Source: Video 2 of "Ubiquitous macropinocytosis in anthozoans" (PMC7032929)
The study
The authors expose living colonies of the reef coral Stylophora pistillata to fluorescent dextrans, gold nanoparticles and latex beads, and follow how these tracers move from seawater through the tissue layers.

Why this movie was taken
It is live imaging of a small dextran in the aboral tissue (the tissue next to the skeleton). A microcolony grown sideways on a glass coverslip sits in an incubation chamber and is viewed from beneath by inverted confocal microscopy, at its edge, where there are gaps between the growing skeletal crystals. No genetic modification. Green is the Texas Red channel (615-625 nm), used to detect 3 kDa Texas Red dextran; the dextran is added to the medium after 3 min 30 s of recording, so green before that is not the dextran. Gray is Symbiodiniaceae, the symbiotic algae, about 10 µm across. Single optical section, one image every 5 s. The movie is one panel, a screencast of the Leica software, with a timer at bottom right that is hard to read in the frames seen. No scale bar; the algae give scale.

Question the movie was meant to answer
After dextran is added to the medium, does it appear in this tissue, where, and how soon?

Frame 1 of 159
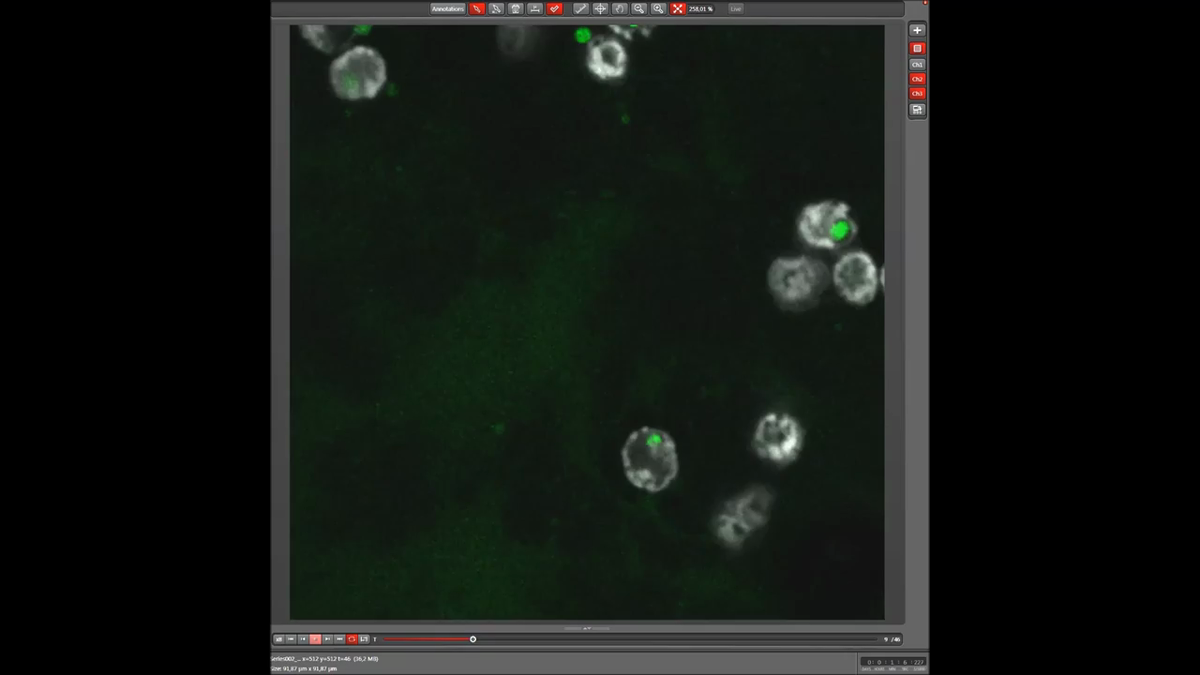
This is the living aboral tissue of the coral, the layers that lie against the skeleton. The algae live inside gastrodermal cells lining the coelenteron, the internal cavity. Beyond a thin mesoglea, the calicoblastic epithelium faces the growing crystals and controls the medium in which they form. Seawater solutes could reach that space through cells, in vesicles, or between cells, past the junctions that seal neighbours together. A 3 kDa dextran crosses intact membranes poorly, so rapid labelling of the narrow intercellular spaces would favour the route between cells, whereas slowly accumulating puncta would suggest endocytosis.

The tissue is now at baseline: the software clock appears to read about 1 min 6 s, before the dextran is added. About a dozen algae are in or near the focal plane, their signal concentrated in peripheral, lobed shells, as expected for chlorophyll in the chloroplast. The compact bright bodies inside two of them cannot be tracer; they are probably autofluorescent accumulation bodies, where algae store degraded material. Small bright granules outside the algae and the faint, patchy haze are likewise pre-existing signal, probably host autofluorescence or background. Host cells are otherwise unlabelled, and no network of cell outlines is visible. Dextran entry must therefore appear as new signal above this pattern.

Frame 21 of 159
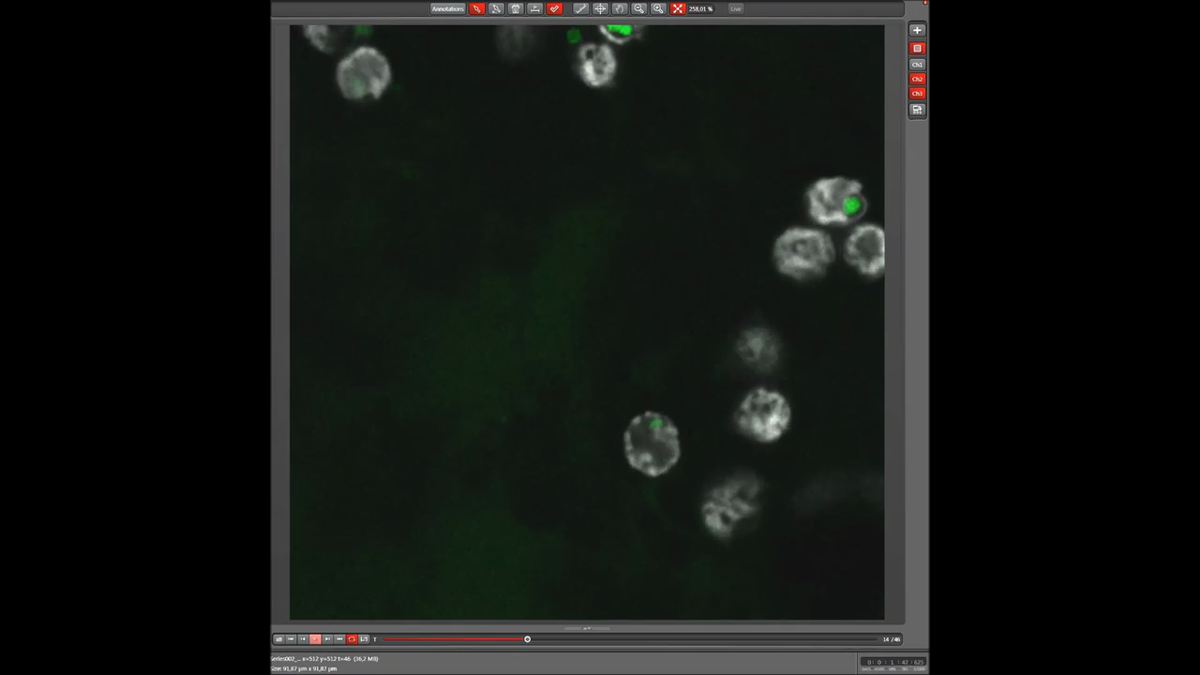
The living tissue is slowly deforming, carrying the algae with it, and no dextran is present yet: the clock reads about 1 min 47 s. Algae on one side shift by roughly 2-5 µm in 41 s while one in the far corner moves only about 1 µm, and neighbours head in different directions. Stage drift would move them all alike, so host tissue contraction or fluid movement in the coelenteron is probably displacing the gastrodermal cells, though the movie cannot separate these.

The tissue also shifts in depth. One alga gradually enters the focal plane between the trio and the cells below, and another near the field edge reveals a bright inclusion. That inclusion therefore matches pre-existing autofluorescence, not uptake. Small host granules fade, probably by leaving focus, and the haze dims slightly without following the algae, suggesting that it comes from another layer. Later isolated bright spots need the same caution; no intercellular network has appeared.

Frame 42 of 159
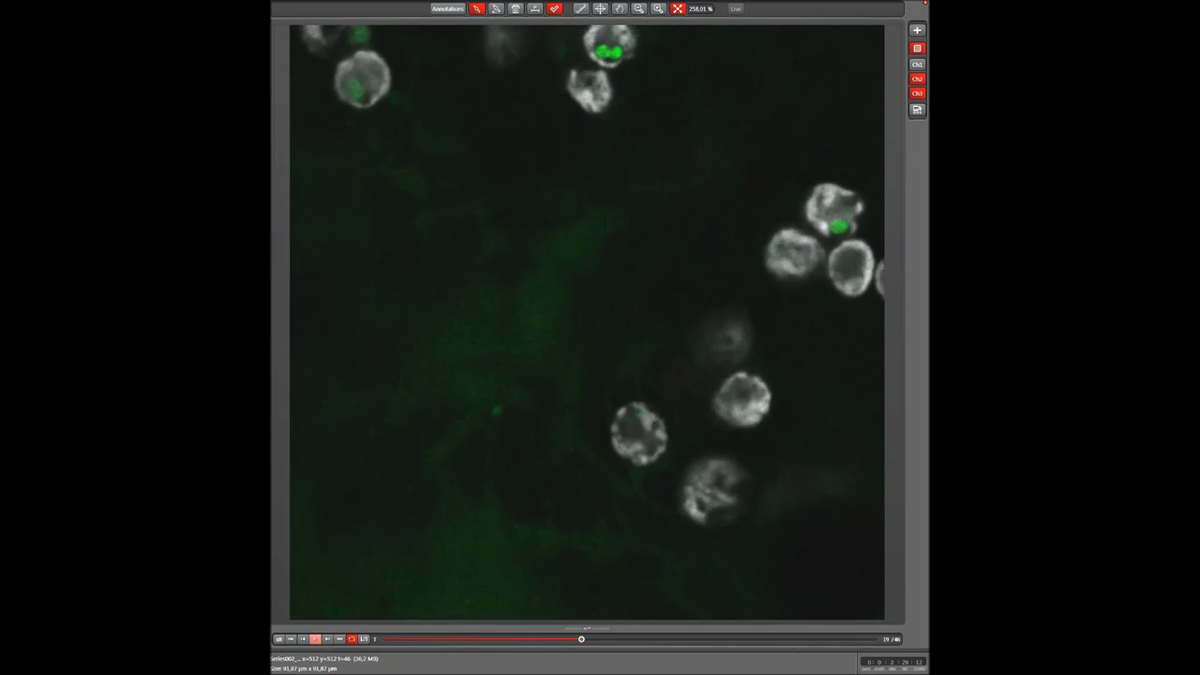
The coral is still deforming about a minute before dextran addition (clock about 2 min 29 s), and some of its gastrodermis now appears to be drawing together. The alga carrying paired accumulation bodies and its neighbour travel about 4 µm toward the lone alga and the two beside it, which move 2-4 µm the opposite way. This convergence strengthens the case for contraction or folding of host tissue, though the cause remains unseen.

The out-of-focus alga that had been rising into view now fades, so the depth shift reverses. In one alga of the trio, the accumulation body shifts from its side to its lower edge as the chloroplast pattern changes, probably because the cell rolls with its host or is cut at another level.

The haze recovers slightly, with faint streaks and a small persistent granule in the alga-free area. None can be dextran; they are probably host autofluorescence entering focus. Even faint lines are therefore baseline, and tracer entry must clearly exceed them.

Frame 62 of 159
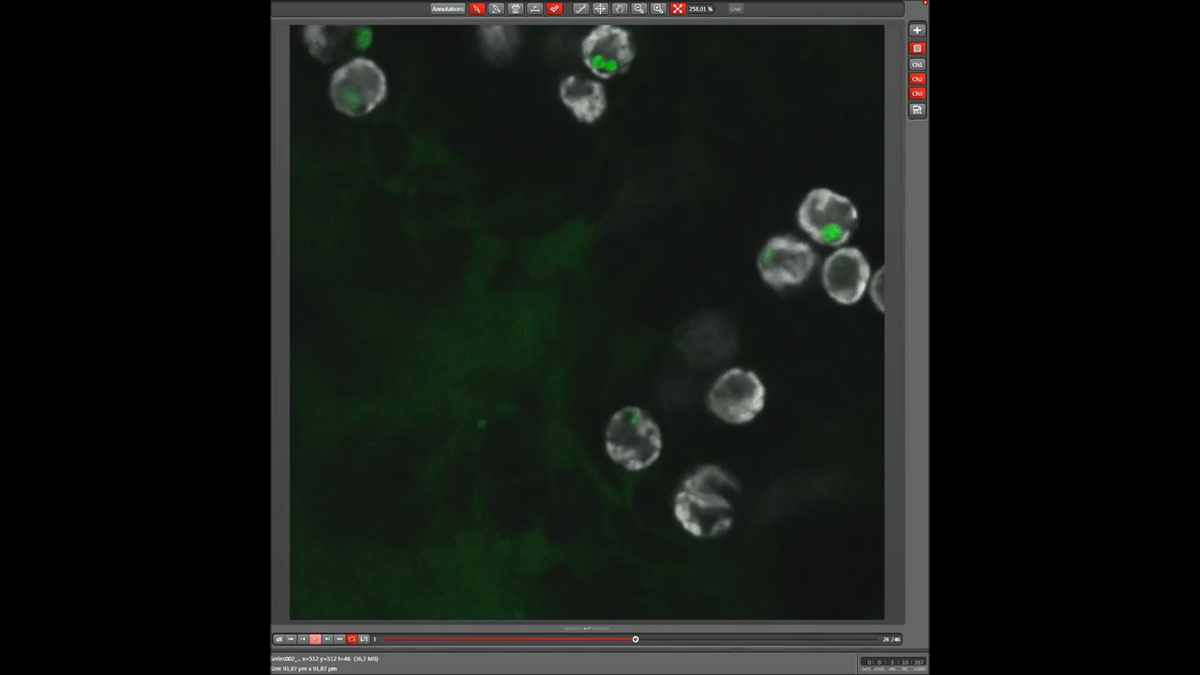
The coral is still at its pre-tracer baseline, about 20 s before dextran addition (clock about 3 min 10 s), yet host tissue now shows a faint open mesh. Near the alga at the upper-left edge, weak signal surrounds dark, rounded gaps a few micrometres across, and fine strands run beside the lower algae. These are probably autofluorescent host tissue entering focus; the section alone cannot say whether the gaps are cells or vacuoles. Resemblance to cell outlines therefore cannot count as paracellular labelling; a clear rise after addition is needed.

The convergence has largely given way to shared movement: most algae shift 1-2 µm the same way, which could include stage drift. However, one alga takes a different course and the persistent granule travels about 3 µm, so layers probably still slide relative to each other.

The out-of-focus alga fades further, while small inclusions sharpen in two others. Dextran cannot explain these; the tissue is probably tilting or shifting through the focal plane.

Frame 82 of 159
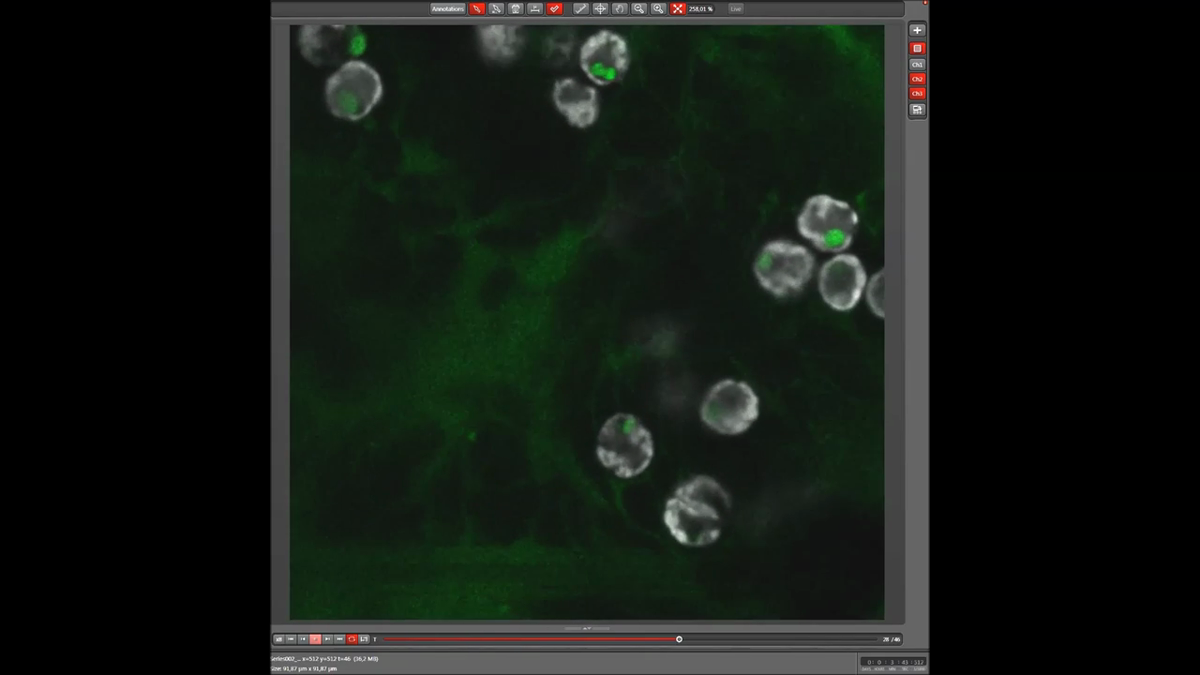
The dextran has probably begun to reach the coral's aboral tissue: the clock reads about 3 min 43 s, some 13 s after addition. The upper-right corner leads. Its glow had already more than doubled at 3 min 35 s, about 5 s after addition, and one image (8.3 s) later it is about five times the baseline. Fine, branching strands and weak haze now extend through formerly dark tissue between there and the trio, and beyond the lower algae, while the far-left side has barely changed. This one-sided spread suggests tracer entering from a nearby source, perhaps a gap at the colony edge.

Thin lines fit dextran in narrow spaces between cells, and seconds is very fast for visible endocytic loading. But the signal is still weak, and these lines could partly be host autofluorescence: the out-of-focus alga changes again and the lower algae move about 2 µm while the trio moves less, so the section is still shifting. The abrupt band along the bottom probably reflects movement during scanning.

The algal interiors show no comparable rise; their bright inclusions predate the tracer.

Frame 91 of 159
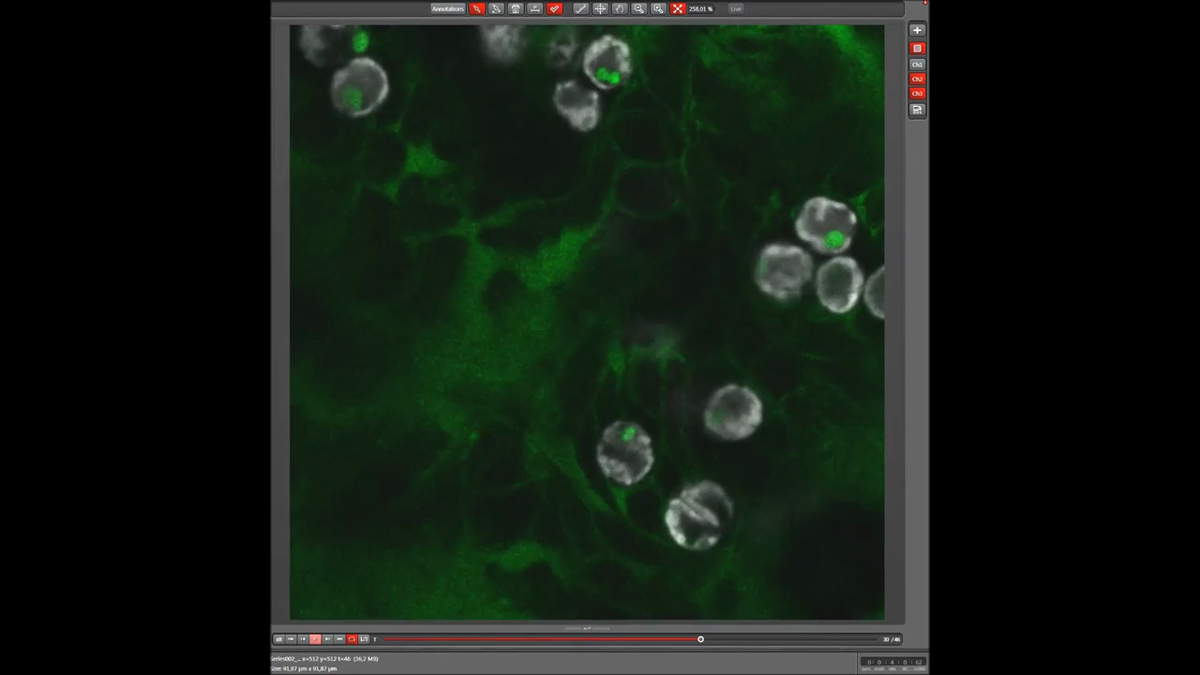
Dextran is now probably filling the spaces between the coral's cells, only about 30 s after addition (clock 4 min 0 s). Signal rises over two successive images: the hazy patches already faintly outlined before tracer sharpen first, then thin lines close around dark, rounded profiles about 9 µm wide between the upper algal pair and the trio. Brighter star-shaped pools with inward-curving edges taper into these lines, as fluid would where rounded cells meet. Connected outlines around dark interiors favour paracellular passage over endocytosis, which should give separate puncta, though one optical section cannot identify the cell layer or show a junction being crossed.

Most algae move only about 1 µm, so refocusing alone is unlikely to explain so widespread a rise. The tracer seems to sweep across the tissue: the upper-right corner brightened first, the middle lines one or two images later, and the far-left tissue only now. Crossing several tens of micrometres in about 20-30 s is what free diffusion of a small dextran would allow, so a source on that side fits, although further entries from above or below remain possible. Most algal inclusions change little. One lower alga's inclusion brightens, but it is still dimmer than it was at the start of the recording, so it is probably returning to focus. The dark lower-right area remains largely unlabelled.

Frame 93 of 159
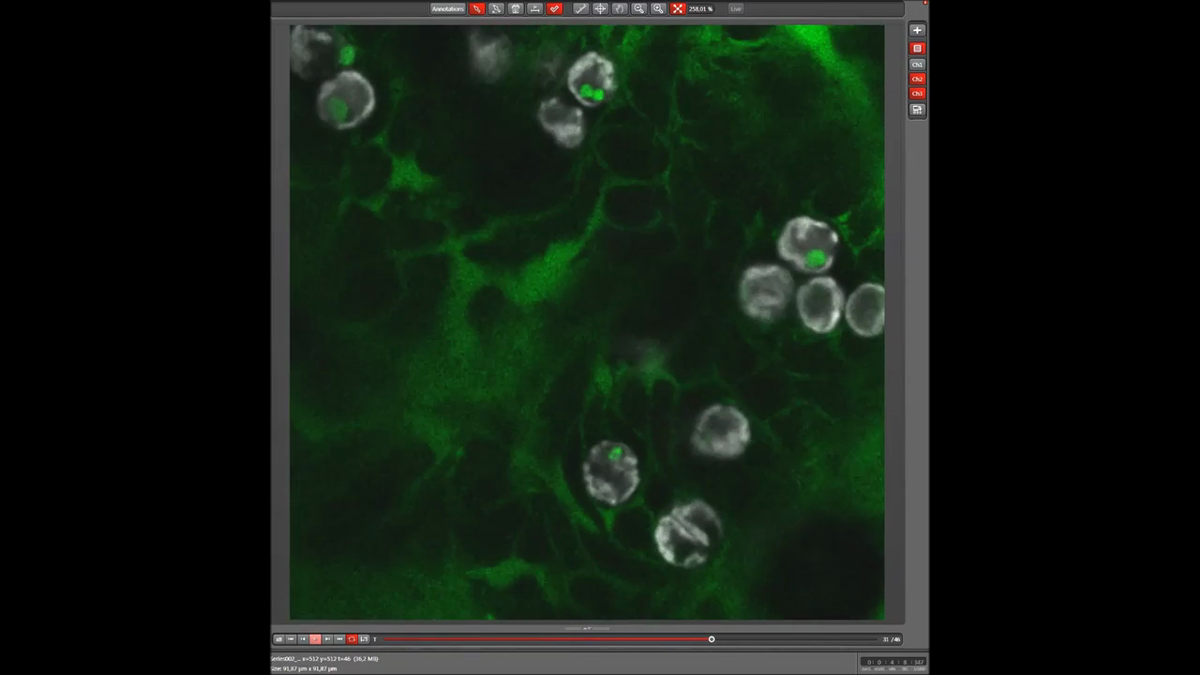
Dextran probably continues to fill the fluid spaces between the coral's host cells, about 38 s after addition (clock 4 min 8 s). In the single 8 s step since the last image, the connected lines and tapering pools brighten by roughly a fifth to a half, while the rounded profiles they enclose stay dark, as expected if intact membranes keep the tracer outside. Fine branches also become clearer beyond the trio and beside the lone lower alga. Algal interiors show no matching rise, and no scattered new puncta suggest endocytosis.

The tissue and its algae jump together by about 3-4 µm. Stage drift could explain much of this, although the trio moves about 1 µm farther than the far-left alga, so slight deformation is likely too. The network keeps its shape as it travels, supporting real cell borders.

The strongest signal is a bright band at the upper-right margin, where tracer first appeared. Movement brings some of it into view, but its position supports a nearby tracer source there, perhaps alongside other entries.

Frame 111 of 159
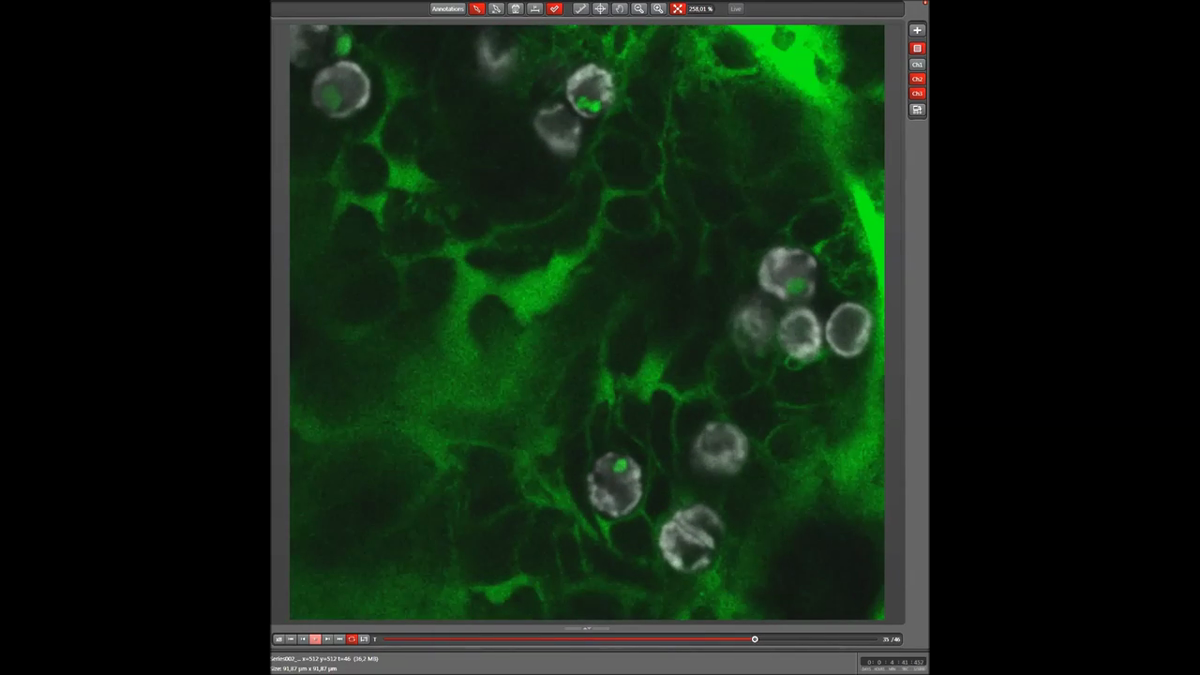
Dextran probably keeps filling the coral's extracellular spaces about 70 s after addition (clock 4 min 41 s), and a larger fluid compartment now borders the tissue. The upper-right band becomes a nearly continuous bright strip beside the trio, brighter than the intercellular lines, which strengthens the case for a source on that side. It could be seawater in an edge gap or coelenteron fluid; this section cannot distinguish them.

The trio and the alga beside it move about 5 µm inward, while most other algae move only about 2 µm. Host tissue there is therefore deforming, which brings more of the strip into view. The lacy strands between strip and algae probably partly reflect this movement, as folded membranes or cell processes bathed in tracer. A closed ring 2-3 µm across also forms against one alga of the trio. Its centre is dark, so it is probably a small cell process or membrane fold outlined by tracer, although an uptake cup cannot be excluded.

Farther away, cell outlines and tapering pools also brighten, notably above the lower algae, where movement is modest. Rounded profiles stay dark. One lower alga's inclusion keeps brightening, but only to about its level before tracer, when it had faded and partly returned, while the trio's brightest inclusion dims; such opposite changes fit refocusing, not uptake. Exclusion by intact membranes still fits better than endocytosis. The dark lower-right area, perhaps skeletal crystal, remains largely unlabelled.

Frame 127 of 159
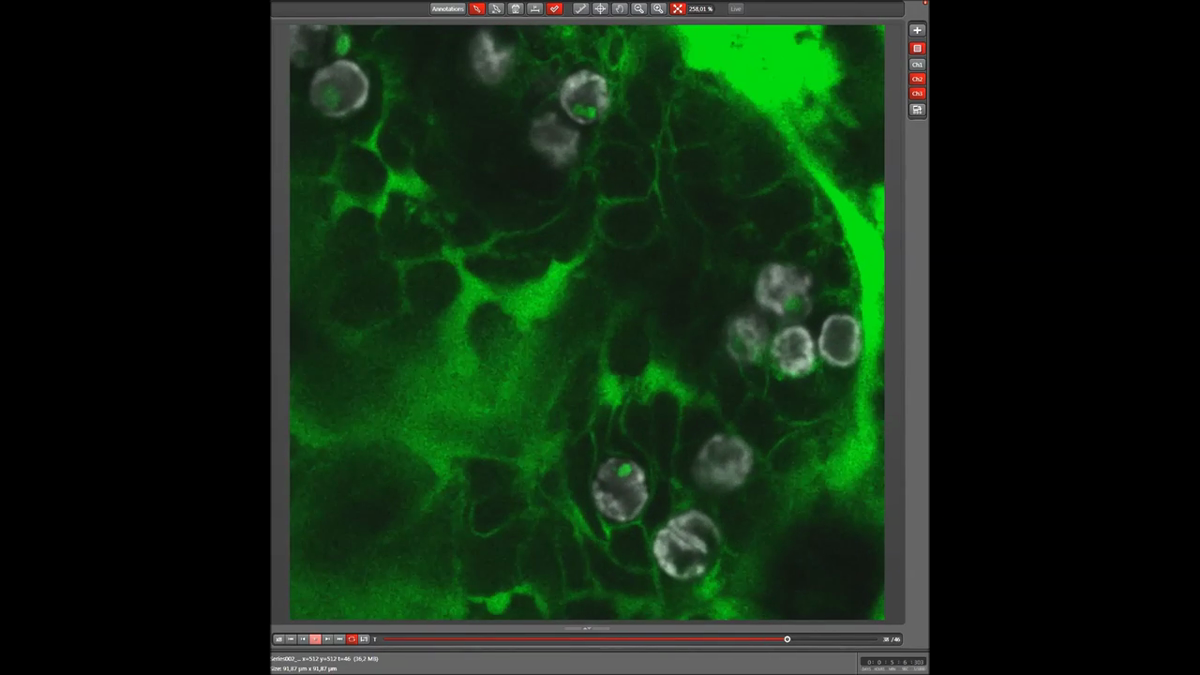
Dextran is now concentrated in the larger fluid compartment beside the coral's tissue, about 95 s after addition (clock 5 min 6 s). Over 25 s, the strip beside the trio widens into a saturated channel joined to a broad pool, and its hazy edge sharpens. The nearby algae move only about 2-3 µm, so tracer accumulation probably contributes, along with the channel widening or shifting into focus.

The tissue's other spaces fill at different speeds. The thin lines between cells are close to a plateau, while the broad diffuse region to the left of the lower algae brightens by about 40% in the same 25 s. That region probably exchanges with seawater more slowly, or lies partly outside the focal plane.

Dark, frilled tissue now shows beyond the strip, so fluid lies between two tissue surfaces. One alga sits almost against it, separated only by a thin margin that is probably host cytoplasm. That favours a gastrodermis-lined coelenteron over an edge gap, without proving it.

Micrometre-wide pools between cells stay dimmer than the channel, so exchange with them may be restricted, unless they are shallow. Rounded profiles remain dark. The lacy strands by the trio thin out and the small ring there disappears, so neither becomes accumulating puncta.

